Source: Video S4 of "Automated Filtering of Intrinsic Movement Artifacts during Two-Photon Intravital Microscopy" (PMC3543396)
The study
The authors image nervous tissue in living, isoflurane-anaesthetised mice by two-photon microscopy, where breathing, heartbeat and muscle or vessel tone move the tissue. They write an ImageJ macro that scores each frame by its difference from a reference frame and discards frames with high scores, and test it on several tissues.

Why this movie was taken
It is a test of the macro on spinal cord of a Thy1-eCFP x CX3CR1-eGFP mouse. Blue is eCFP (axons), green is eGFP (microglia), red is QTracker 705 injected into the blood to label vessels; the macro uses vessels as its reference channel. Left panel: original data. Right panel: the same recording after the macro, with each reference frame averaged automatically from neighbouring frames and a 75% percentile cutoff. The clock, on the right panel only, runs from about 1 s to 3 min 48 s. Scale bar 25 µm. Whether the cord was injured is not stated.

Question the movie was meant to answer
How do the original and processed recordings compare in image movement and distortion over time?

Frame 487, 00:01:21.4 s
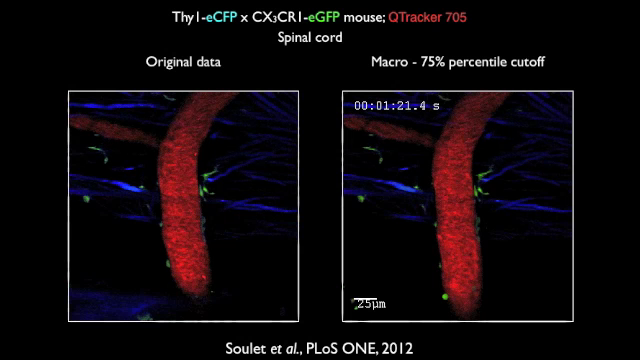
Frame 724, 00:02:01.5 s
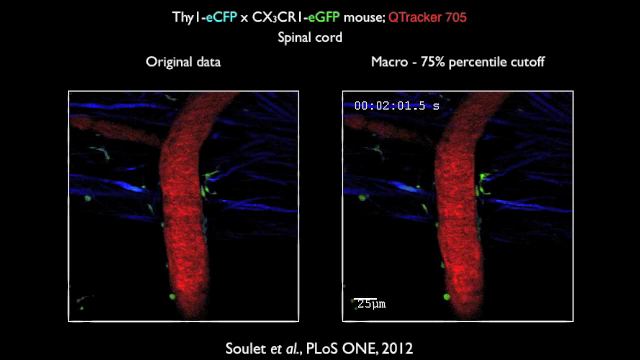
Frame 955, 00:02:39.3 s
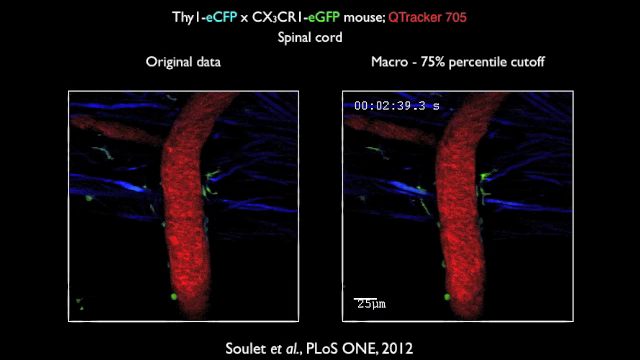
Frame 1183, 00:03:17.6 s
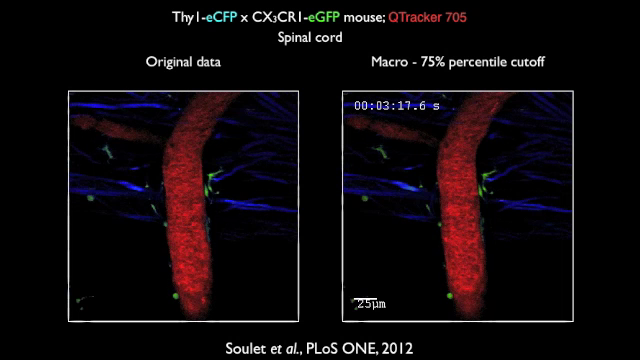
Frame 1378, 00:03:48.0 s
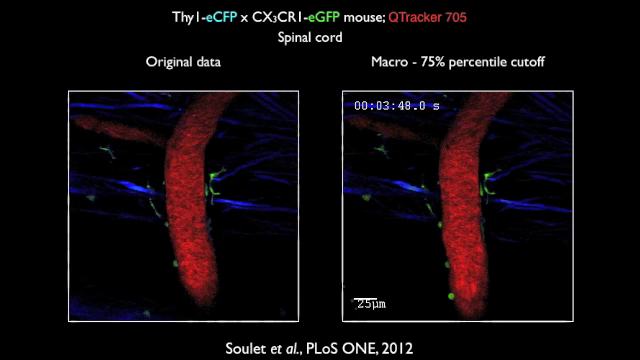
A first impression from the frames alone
Blood texture turns from cross-wise grain to smooth lengthwise streaks during pushes. In ordinary scans the QTracker-filled lumen has a cross-wise grain, as expected when red cells move far between successive scan lines. In the displaced stretch at frame 433 and in the upper vessel at frame 1299 (more weakly at 905), the texture is smoother and runs along the vessel. At frame 1299 the vessel is still close to its usual width, so the plane may not simply be grazing the wall. Lengthwise streaks would appear if blood slowed until it roughly kept pace with the slow scan axis, so each push might briefly slow venous flow, as a pressure swing in the chest could. The alternatives are a plane closer to the wall, where flow is slower and cells fewer, or blur from tissue moving during the scan.

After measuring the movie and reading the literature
Blood texture turns streaky just after breath-like jerks
In one vessel of one mouse spinal cord, the grain of the flowing blood turned from cross-wise to lengthwise about a tenth of a second after 24 of 47 regular tissue jerks, and before only 1 of 47, as it would if the blood briefly slowed, although blood speed was never measured.

What cannot be tested comes first. No red-cell speed, respiration trace, flow direction or vessel type is available, and the only other testable vessel, in S1, mostly keeps its cross-wise grain through pushes. Everything below concerns one vessel in one mouse.

That vessel is filled with a plasma label, so red cells appear as dark grain. Usually the grain lies across the vessel, as expected when cells travel far between scan lines. The first reader noticed that it turns lengthwise in a few displaced scans. That is real. All three named frames, and six more, exceed every undisplaced frame: 9 of 58 push frames pass Z 4, against 0 of 248 at rest and 0 of 94 neighbours.

Each scan is drawn top to bottom, so row number is also time. Aligned on 47 pushes, about 4.8 s apart, texture is unchanged before peak displacement, peaks near 0.1 s afterwards and recovers by about 0.25 s. Windows with Z above 2 follow 24 of 47 pushes and precede 1 of 47. About half the pushes therefore show nothing detectable.

Is it blood or geometry? Green spots beside the vessel keep their rows and lengths where visible, so tissue is not stretched. Contrast is preserved, so blur is unlikely. I then asked whether the surrounding axons and cells look as they do at rest. In windows where they do, texture is still more lengthwise after the peak than before it (1.32, n 19, against 0.16, n 64; p=0.005), and after the peak it does not depend on how far the surroundings have changed. Out-of-plane windows before the peak show nothing (112 windows, none above 2).

The plane explanation survives in part. In two of the three named frames, 433 and 1300, the plane clearly changed. At rest, where the vessel tapers out of plane, grain also leans lengthwise. The strong streaks are mostly dimmer, strictly matched windows are few, and axial length alone does not separate most lower-vessel cases.

I favour a brief slowing, about 60%. The published relation between scan speed, cell speed and apparent size (PMC6610068) predicts stretched cells when blood moves with the slow scan at a few tenths of a mm/s. That speed and its cause, perhaps a breath, are inferred.

The source text and the figures opened treat these frames only as artefacts. Respiration-dependent flow in mouse cortex is in print by title, so this is at most a spinal case of a known kind. Line scans with a breathing trace, at several depths, would decide.

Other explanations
1. Different plane, nearer roof or floor where flow is slower: about 30%. For: at rest D rises from -0.31 to +0.09 where the vessel tapers out of plane; the plane clearly changed in two of the three named frames, 1300 and 430, and in 1198; the strong streaks are mostly dimmer (dI -0.12 to -0.42). Against: 637 and 727 are streaked with rest-like surroundings (similarity 0.96 and 0.94, rest 10th percentile 0.93), 904 too (0.90 against 0.89) though weak; 400, 115 and 172 fall just short (0.87-0.88 against 0.95-0.98). 112 pre-peak windows also out of plane show nothing (Z -0.05, none above 2). Rest frames narrower by 3 px or more show no rise (n 94, mean -0.10). Not excluded: the return path may reach depths the outward path does not, and similarity is judged over a 29-row band of sparse landmarks.
2. Tissue carried along the slow axis: about 3%. Against: spots keep row and length.
3. Blur or compression: about 4%. Against: contrast kept, no change during fast movement before the peak.
4. Faster or reversed flow showing steady streams of different haematocrit: about 3%, untestable without velocity.

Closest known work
Nearest opened: PMC6610068, formula for apparent red-cell stretch when scanning with flow. Same: optical mechanism. Differs: brain line scans, no breath-locked change.
PMC9191662, opened: flow strongly pulsatile in cortical venules under anaesthesia. Differs: brain; the passages read concern cardiac pulsatility.
PMC11014502, opened: mouse spinal venule speeds by line scan, breathing kept near 1 Hz; no respiratory modulation in passages read.
PMC4437044, opened: spinal microvessel speeds 1-2.5 mm/s after injury; no breathing analysis in passages read.
PMC9405895, opened in passages, and PMC3305760, abstract opening only: human neck venous flow; the latter reports jugular flow higher in inspiration, lower in expiration.
Not openable: PMC3330793 (Santisakultarm 2012), whose title reports 'cardiac- and respiration-dependent pulsatile blood flow in cortical blood vessels in mice'; PMC4420886 (Farrar 2015, dorsal spinal venous flow), closest anatomically. Overlap unknown.
Left as new: only a push-locked, delayed texture change in one spinal vessel, seen in frames normally discarded.

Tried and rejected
Axial length alone failed to separate most lower-vessel streaks. First pass kept duplicate frames (426, tightened to 400). 'Streaks only where the cut vessel is narrow' not supported. 'Whole image stretched' rejected on green spots. 'Throughout the push' replaced by 'after the peak'. S1 did not replicate. One script failed on a syntax error.

